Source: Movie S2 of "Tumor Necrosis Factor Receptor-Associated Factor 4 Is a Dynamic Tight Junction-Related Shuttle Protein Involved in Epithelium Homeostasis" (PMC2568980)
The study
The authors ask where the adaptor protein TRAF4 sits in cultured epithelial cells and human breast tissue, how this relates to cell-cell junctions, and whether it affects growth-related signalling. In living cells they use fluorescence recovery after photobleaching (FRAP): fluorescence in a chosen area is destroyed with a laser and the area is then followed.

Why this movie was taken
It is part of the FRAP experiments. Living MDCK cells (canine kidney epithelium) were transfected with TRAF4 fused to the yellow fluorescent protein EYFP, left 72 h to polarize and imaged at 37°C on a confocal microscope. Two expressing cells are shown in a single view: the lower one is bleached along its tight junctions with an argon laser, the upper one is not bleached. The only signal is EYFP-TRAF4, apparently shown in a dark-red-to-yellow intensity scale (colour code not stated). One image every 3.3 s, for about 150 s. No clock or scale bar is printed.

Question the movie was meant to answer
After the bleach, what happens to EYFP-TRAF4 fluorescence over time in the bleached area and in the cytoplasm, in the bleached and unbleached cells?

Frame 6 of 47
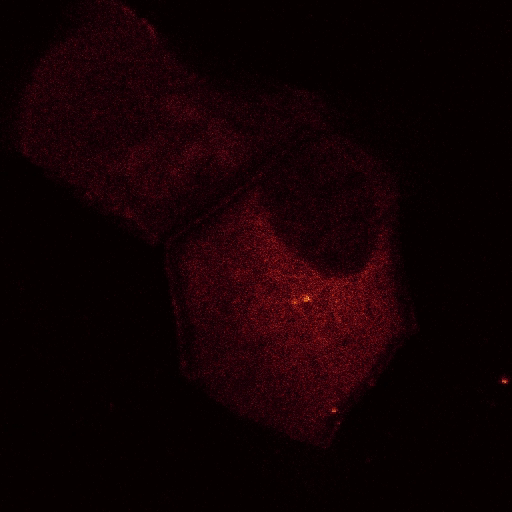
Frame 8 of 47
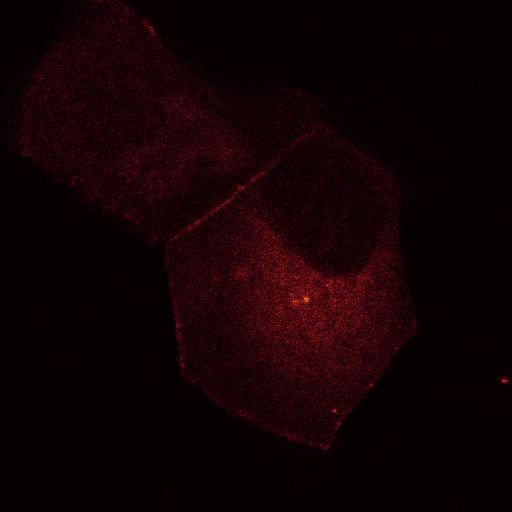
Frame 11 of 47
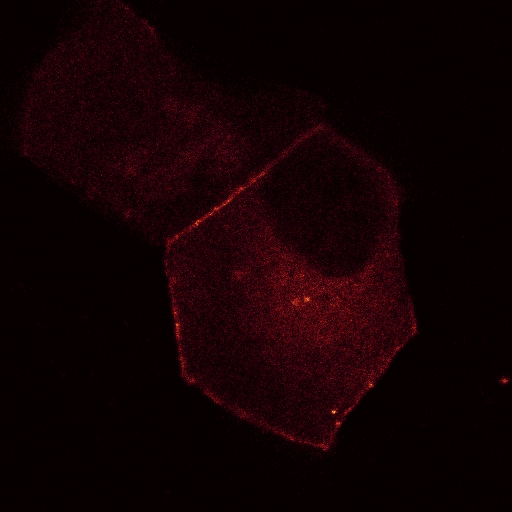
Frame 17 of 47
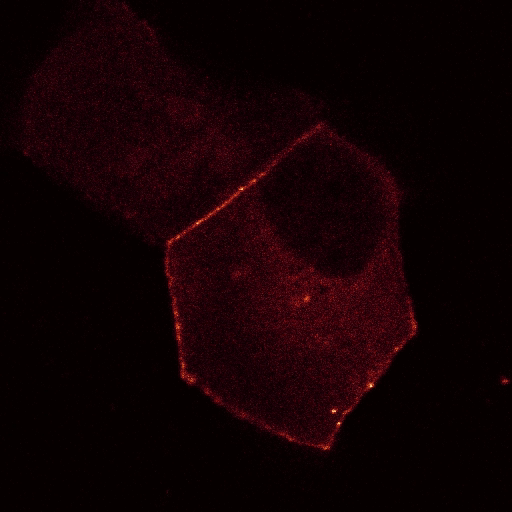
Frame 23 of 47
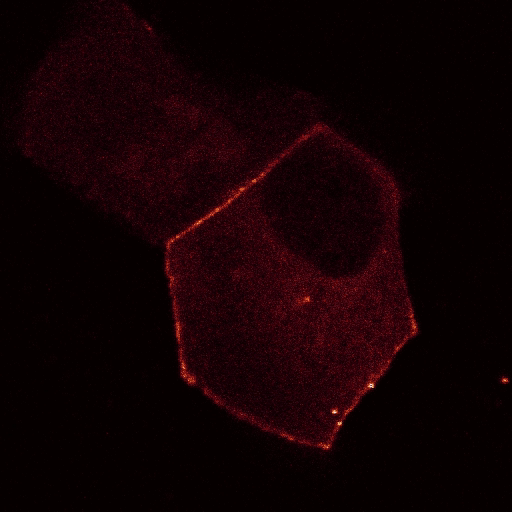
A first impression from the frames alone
Some of the early in-place return could be EYFP photophysics rather than TRAF4 exchange. The frames show a sharp line returning within one interval of its darkest point, on all edges together and with the old bright beads in their old positions. Exchange predicts this, but so does reversible photobleaching, in which bound EYFP molecules regain fluorescence without moving. Established knowledge: yellow fluorescent proteins can enter reversible dark states that recover over seconds or longer. The notes treated the regained signal as new molecules arriving. The continuing loss in the central cytoplasm shows that soluble protein mixes, but it does not prove that every regained junctional photon came from a new molecule. If part of the fast phase is reversible, the mobile fraction and the roughly 13 s half-gain time are both misjudged.

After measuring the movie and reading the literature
Not all regained border light is accounted for
In one bleached cell, only about 37-58% of the light regained along its border is matched by loss from the cell interior seen in the same optical slice; the rest could be protein arriving from above or below or tag molecules switching back on, and the movie cannot separate the two.

The tests that would settle this (fixed cells, z-stacks, a non-switching tag) are not available. Everything below is one bleached cell; Movie S1 is the same data.

The question is whether fluorescence returning to a bleached tight-junction border is new TRAF4 arriving or partly old EYFP switching back on.

The return is real. The border falls to 9% of its starting signal in frame 7 and is 21% one interval later, in 9 of 9 segments. But segments then proceed at different speeds, with time constants from 12 to 36 s, slowest beside the nucleus. Of four bright bodies, two refill slowly, one about as fast as the line with an unstable fit, and one was never fully bleached. Bleached cytosol beside the line jumps as well. Frame 7 lies inside the bleach period, so the first step is not a clean recovery step.

Movement of protein is supported. The core drains from 91% to 54% while the border fills, and the cytosol evens out.

In-plane movement does not balance the books. Of the first-step gain, about 59% is unmatched by interior loss. To frame 23, 42-63% is unmatched over a wide range of intensity scales, and 44-59% if frame 7 is left out. The surplus equals 11-25% of the bleached signal. A mass-conserving model reproduces the average first jump, but only by draining the neighbouring cytosol twice as much as seen; it also leaves total signal too low and misses individual edges (4 of 9 under-predicted; correlation p 0.14).

Adding a source repairs the pooled fit. A reversible dark pool and an out-of-plane pool do so equally well (misfit 0.0348 to 0.0014 for both). From frame 8 the dark pool is slightly better pooled (0.0013 against 0.0017) and the out-of-plane pool slightly better edge by edge (0.0033 against 0.0042), while no source at all is as good on edges (0.0031). The cause is therefore untested, not merely uncertain.

The paper reports the fast recovery (8.3 s, 76% mobile, n=14) and states that bleaching is irreversible. Its mean curve lies above the single-exponential fit early and below it later. That reversible dark states can mimic fast recovery is published (PMC4169462), which adds that fast proteins suffer less.

Verdict: a fair, known caveat. TRAF4 exchange is not overturned; its half-time and mobile fraction are less certain than printed.

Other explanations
1. Out-of-plane supply (inferred; about 50% as the main part of the surplus). For: fits as well as photophysics and slightly better edge by edge. Against: no z data; from f8 the pooled fit is slightly worse. 
2. Reversible EYFP (about 35% as main part; about 60% that it contributes a few percent or more). For: surplus of 11-25% of bleached signal; photoswitching reported for YFP and GFP; fits equally well. Against: unequal edges (9 segments), slow corner and b3 (2 of 4 bodies; b2 goes the other way), best-fit source too slow to be most of the first jump. None decisive. 
3. Bleach-frame effect (about 50% that it inflates f7-f8). f7 is inside the bleach period; a too-dim first image is a known fault. Not the whole story: 44-59% of gain is unmatched from f8. 
4. Intensity-scale artefact (about 10%): surplus remains for gammas 0.7-1.5 and for R or RGB sum. 6.5% of pre-bleach line pixels are near the top of the red scale. 
5. Focus drift (about 5%): ~1 px in-plane drift and a smooth upper-cell decline.

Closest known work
Nearest: PMC4169462 (opened): reversible dark states create a false fast FRAP phase; cites Sinnecker et al. for CFP/YFP; says the artefact is weaker for fast proteins. Differs: H2B-GFP in nuclei. What is left as new is only the bookkeeping for this one TRAF4 cell, without a cause. Mueller et al. 2012, PMC3318116: not available, known only through PMC4169462. PMC3848981 (opened): same group, repeats the FRAP claim; no photophysics control in passages found. PMC3072413 (opened): CFP brightening under YFP-wavelength light, related only. PMC2568980: source, opened.

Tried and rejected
My first draft said the jump alone does not need photophysics; withdrawn, because the in-plane model over-drains the adjacent cytosol and 59% of the first step is unmatched. It also put in-plane-backed exchange at 85%; lowered. Rising total as proof of photophysics: rejected, the slice is open in z. Single-exponential back-extrapolation excess (line 0.084): rejected as a signature, bleached cytosol shows 0.068 and f7 is a bleach-period frame. Beads as fixed control: saturated, one contrary. Upper-cell balance (0.887 to 0.925): glare from the line. S1 as replicate: same data. The first simulation returned nothing; the coarser one hit its D limit and was rerun wider.

